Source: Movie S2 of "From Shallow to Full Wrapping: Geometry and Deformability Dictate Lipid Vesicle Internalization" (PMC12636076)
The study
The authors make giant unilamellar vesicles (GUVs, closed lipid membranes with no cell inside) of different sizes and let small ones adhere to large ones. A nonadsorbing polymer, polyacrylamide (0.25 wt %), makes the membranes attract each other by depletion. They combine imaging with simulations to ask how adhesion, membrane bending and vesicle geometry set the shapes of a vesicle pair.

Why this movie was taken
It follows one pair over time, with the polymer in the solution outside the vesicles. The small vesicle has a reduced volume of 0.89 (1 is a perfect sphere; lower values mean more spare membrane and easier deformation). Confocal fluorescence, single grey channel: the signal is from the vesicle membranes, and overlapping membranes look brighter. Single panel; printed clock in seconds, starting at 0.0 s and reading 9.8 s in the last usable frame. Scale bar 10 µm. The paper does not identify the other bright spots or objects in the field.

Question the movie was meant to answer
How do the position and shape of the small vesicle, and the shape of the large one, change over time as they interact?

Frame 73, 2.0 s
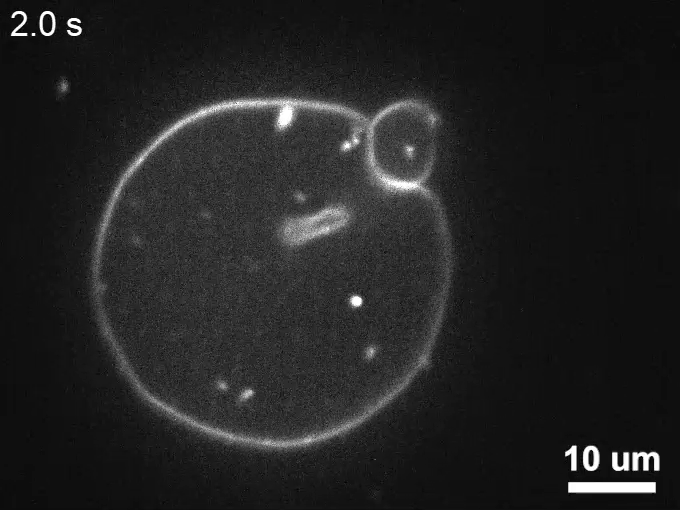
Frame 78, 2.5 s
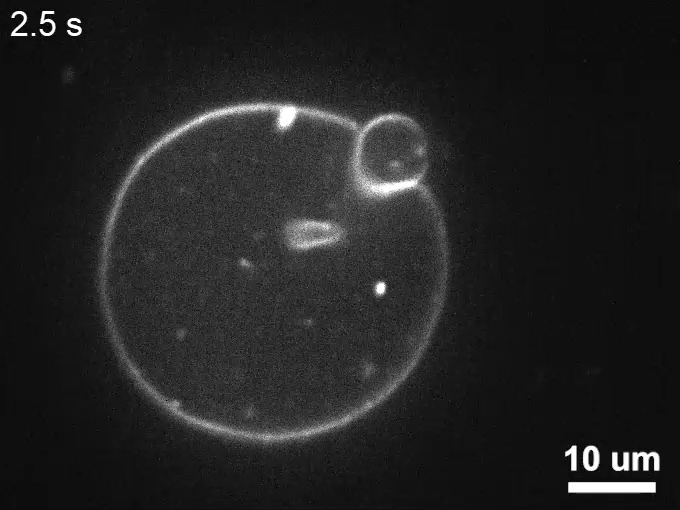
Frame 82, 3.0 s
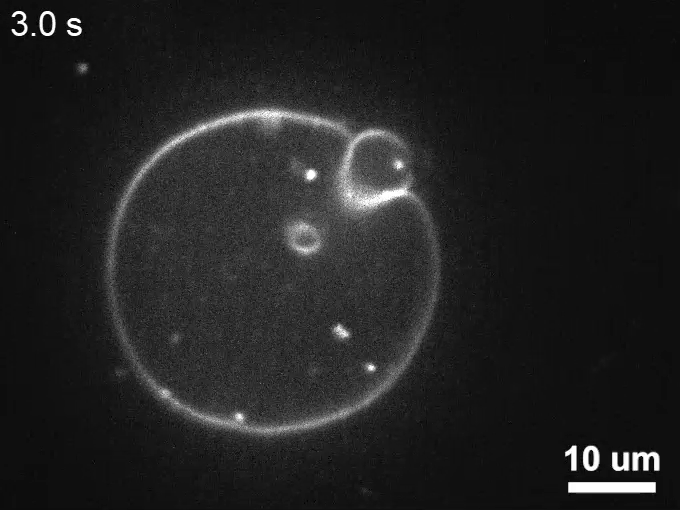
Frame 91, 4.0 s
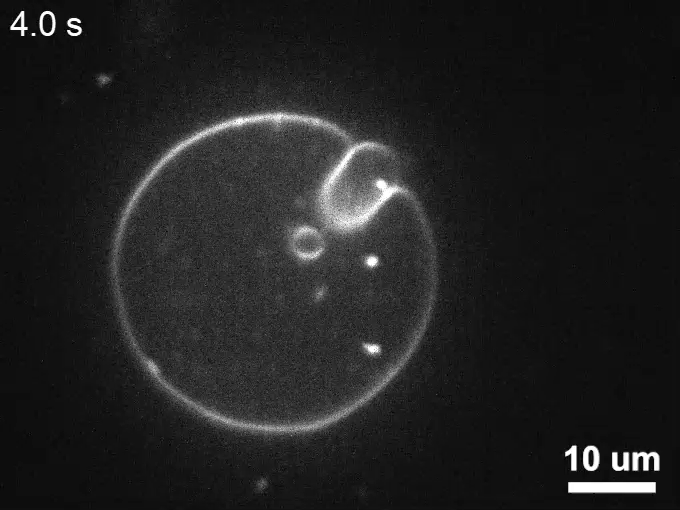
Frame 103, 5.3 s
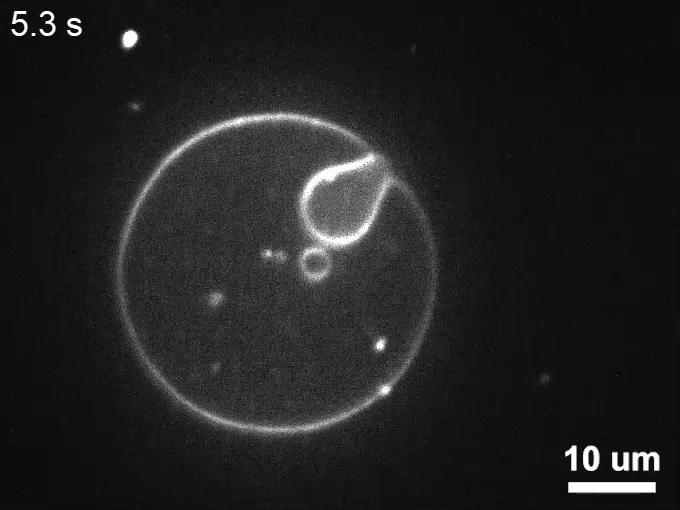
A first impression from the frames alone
Wrapping pauses near half coverage, then the small vesicle plunges in end-first. Seen: the adhered arc spreads quickly, then barely grows from about 2.0 to 3.3 s while the small vesicle looks nearly round. Its inner end then extends within about 0.7 s, with its long axis along the large vesicle's surface normal. Known: theory for soft vesicles predicts a prolate, then oblate, then end-first prolate sequence, with energy barriers (PMC9933614, cited in the notes). Inference: the pause is the wait to cross a shape or orientation barrier. The hazy inner wall clears at about 4.4 s, so rotation of the long axis back into the focal plane could mimic part of the plunge.

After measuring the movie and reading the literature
Apparent wrapping pause is mostly an off-centre slice
In one vesicle pair the bright contact line seen in a single optical slice nearly stops lengthening for about 1.4 seconds, but the small vesicle keeps sinking into the large one at a steady speed, so the "pause" is more likely a slice that no longer cuts the small vesicle through its middle than a wait at an energy barrier.

Untested first: this event was filmed in one optical slice, so neither 3D wrapped area nor tilt can be measured, and there is one such event.

A small, floppy vesicle sticks to a large one and is swallowed in about six seconds. The first reader saw the contact line spread, stop near half coverage while the vesicle looked round, then an end-first plunge, and proposed a wait at an energy barrier.

The stop in the contact line is real in the slice. The arc grew at 7.2, 1.2 and 7.7 um/s, and the slow stretch survives 4 px errors in every one of 400 trials. The round look and the later elongation are also there.

Engulfment does not stop. The two centres approach at 4.4, 4.2 and 3.4 um/s, the free cap halves, and the large outline shrinks fastest in the supposed pause. Against my reading, pocket depth and wrapped share do slow about twofold beyond junction error.

The slice itself is suspect. The small section loses a quarter of its area and regains it. An ellipsoid of conserved volume with so round a central section would have reduced volume 0.99 at 2.4-2.9 s, not 0.89. The wrapped wall blurs and sharpens over the same period. I infer that the slice left the vesicle's middle, perhaps by tipping. But the nearly spherical vesicle of Movie S3 also lost section area (20%) and gained wall width, without any plateau. So those signs do not prove tilt, and leaving the middle makes a plateau only if shape matters too. In one of two pairs in Movie S1, a floppy vesicle looks round and then suddenly long, with its blurred end visible out of plane (by eye).

The barrier reading fares worse. In the paper's Fig. S7, a vesicle of reduced volume 0.8 shows a hump near half wrapping only at weak adhesion; at stronger adhesion energy falls steadily through it, and this pair is estimated to be in that range. Units were not verified, and an orientation path may not be captured.

The paper prints this pair at 0, 2.0, 4.5, 5.1 and 10.7 s, skipping the interval. Its text reports the shape sequence; theory (PMC9933614) and rigid rods (PMC11025115) give close precedents. What remains new is a possible twofold slowing in 1 of 1 floppy vesicle, absent in 1 of 1 round one.

Caution: the movie's scale bar makes the vesicle about 1.5 times larger than Table S3.

Verdict: in-plane plateau confirmed, barrier not supported, off-centre slice most likely (about 60%), low interest.

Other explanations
(a) Real partial slowing near half coverage (hydrodynamic or bending), with some off-plane effect: about 22%. For: the twofold fall in depth and share slopes, absent in S3. Against: steady centre approach. 
(b) Waiting at a shape or orientation barrier (first reader): about 8%. For: PMC9933614 predicts discontinuous prolate-oblate-rocket changes near half wrapping, and the plateau sits at 0.44-0.56. Against: no halt in approach; the source paper's own Fig. S7, for nu_small 0.8, shows total energy with a small hump near f 0.5 only at low adhesion (w = 5) and falling steadily through 0.5 at w of 15 or more. This pair has R/L 2.74/0.6 = 4.6, so w R^2/kappa about 21 (calculation from a check values). Caveats: S7 units were not verified, nu 0.89 is not plotted, and these are minimised energies that may hide an orientation path. 
(c) Whole-field focal drift: about 10%. For: large outline shrinks in the pause and regrows at 8-9 s; tubule shortens together. Against: far-wall width unchanged (weak test); in S3 the outline shrinks during wrapping and stops when it ends. 
(d) Noise, splicing, junction error: rejected.

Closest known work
Nearest: PMC12636076 (source, opened): same pair and same prolate-dome-end-first sequence; only the arc-against-time plateau is absent. 
PMC9933614 (opened, passages): theory, nu 0.8 vesicle at a planar membrane, prolate-oblate-rocket with barriers; no kinetics. 
PMC11025115 (opened, passages): same lab, rigid rods with depletion adhesion; side-attached rods hinge in end-first within seconds. 
PMC10214445 (opened, passages): rigid dumbbells tilt during wrapping by GUVs and slow at the waist in simulation; focus was adjusted during acquisition. 
PMC12869388 (opened, passages): simulated soft targets can stall below half engulfment, in a phagocytosis model. 
Left as new: only a possible twofold, single-event, single-slice slowing in a soft vesicle.

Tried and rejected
Automatic wrapped-arc detection by outside brightness failed (glare marked everything wrapped; 0.41 for a nearly free vesicle); replaced by hand junctions, then tested with 4 px random error. Wall blur and section-area loss as proof of tilt: rejected after S3 showed both. The first S3 test used a different measure (share inside the large outline); repeated with the same arc measure. Small contours are pulled by bright particles in frames 83, 87, 91; section areas after about 6.5 s are unreliable; S3 contour is unreliable from about 3.7 s (closure; frame 93 used only with caution). Inner-wall half-width failed at frames 91-93. S1 was not measured, only viewed.

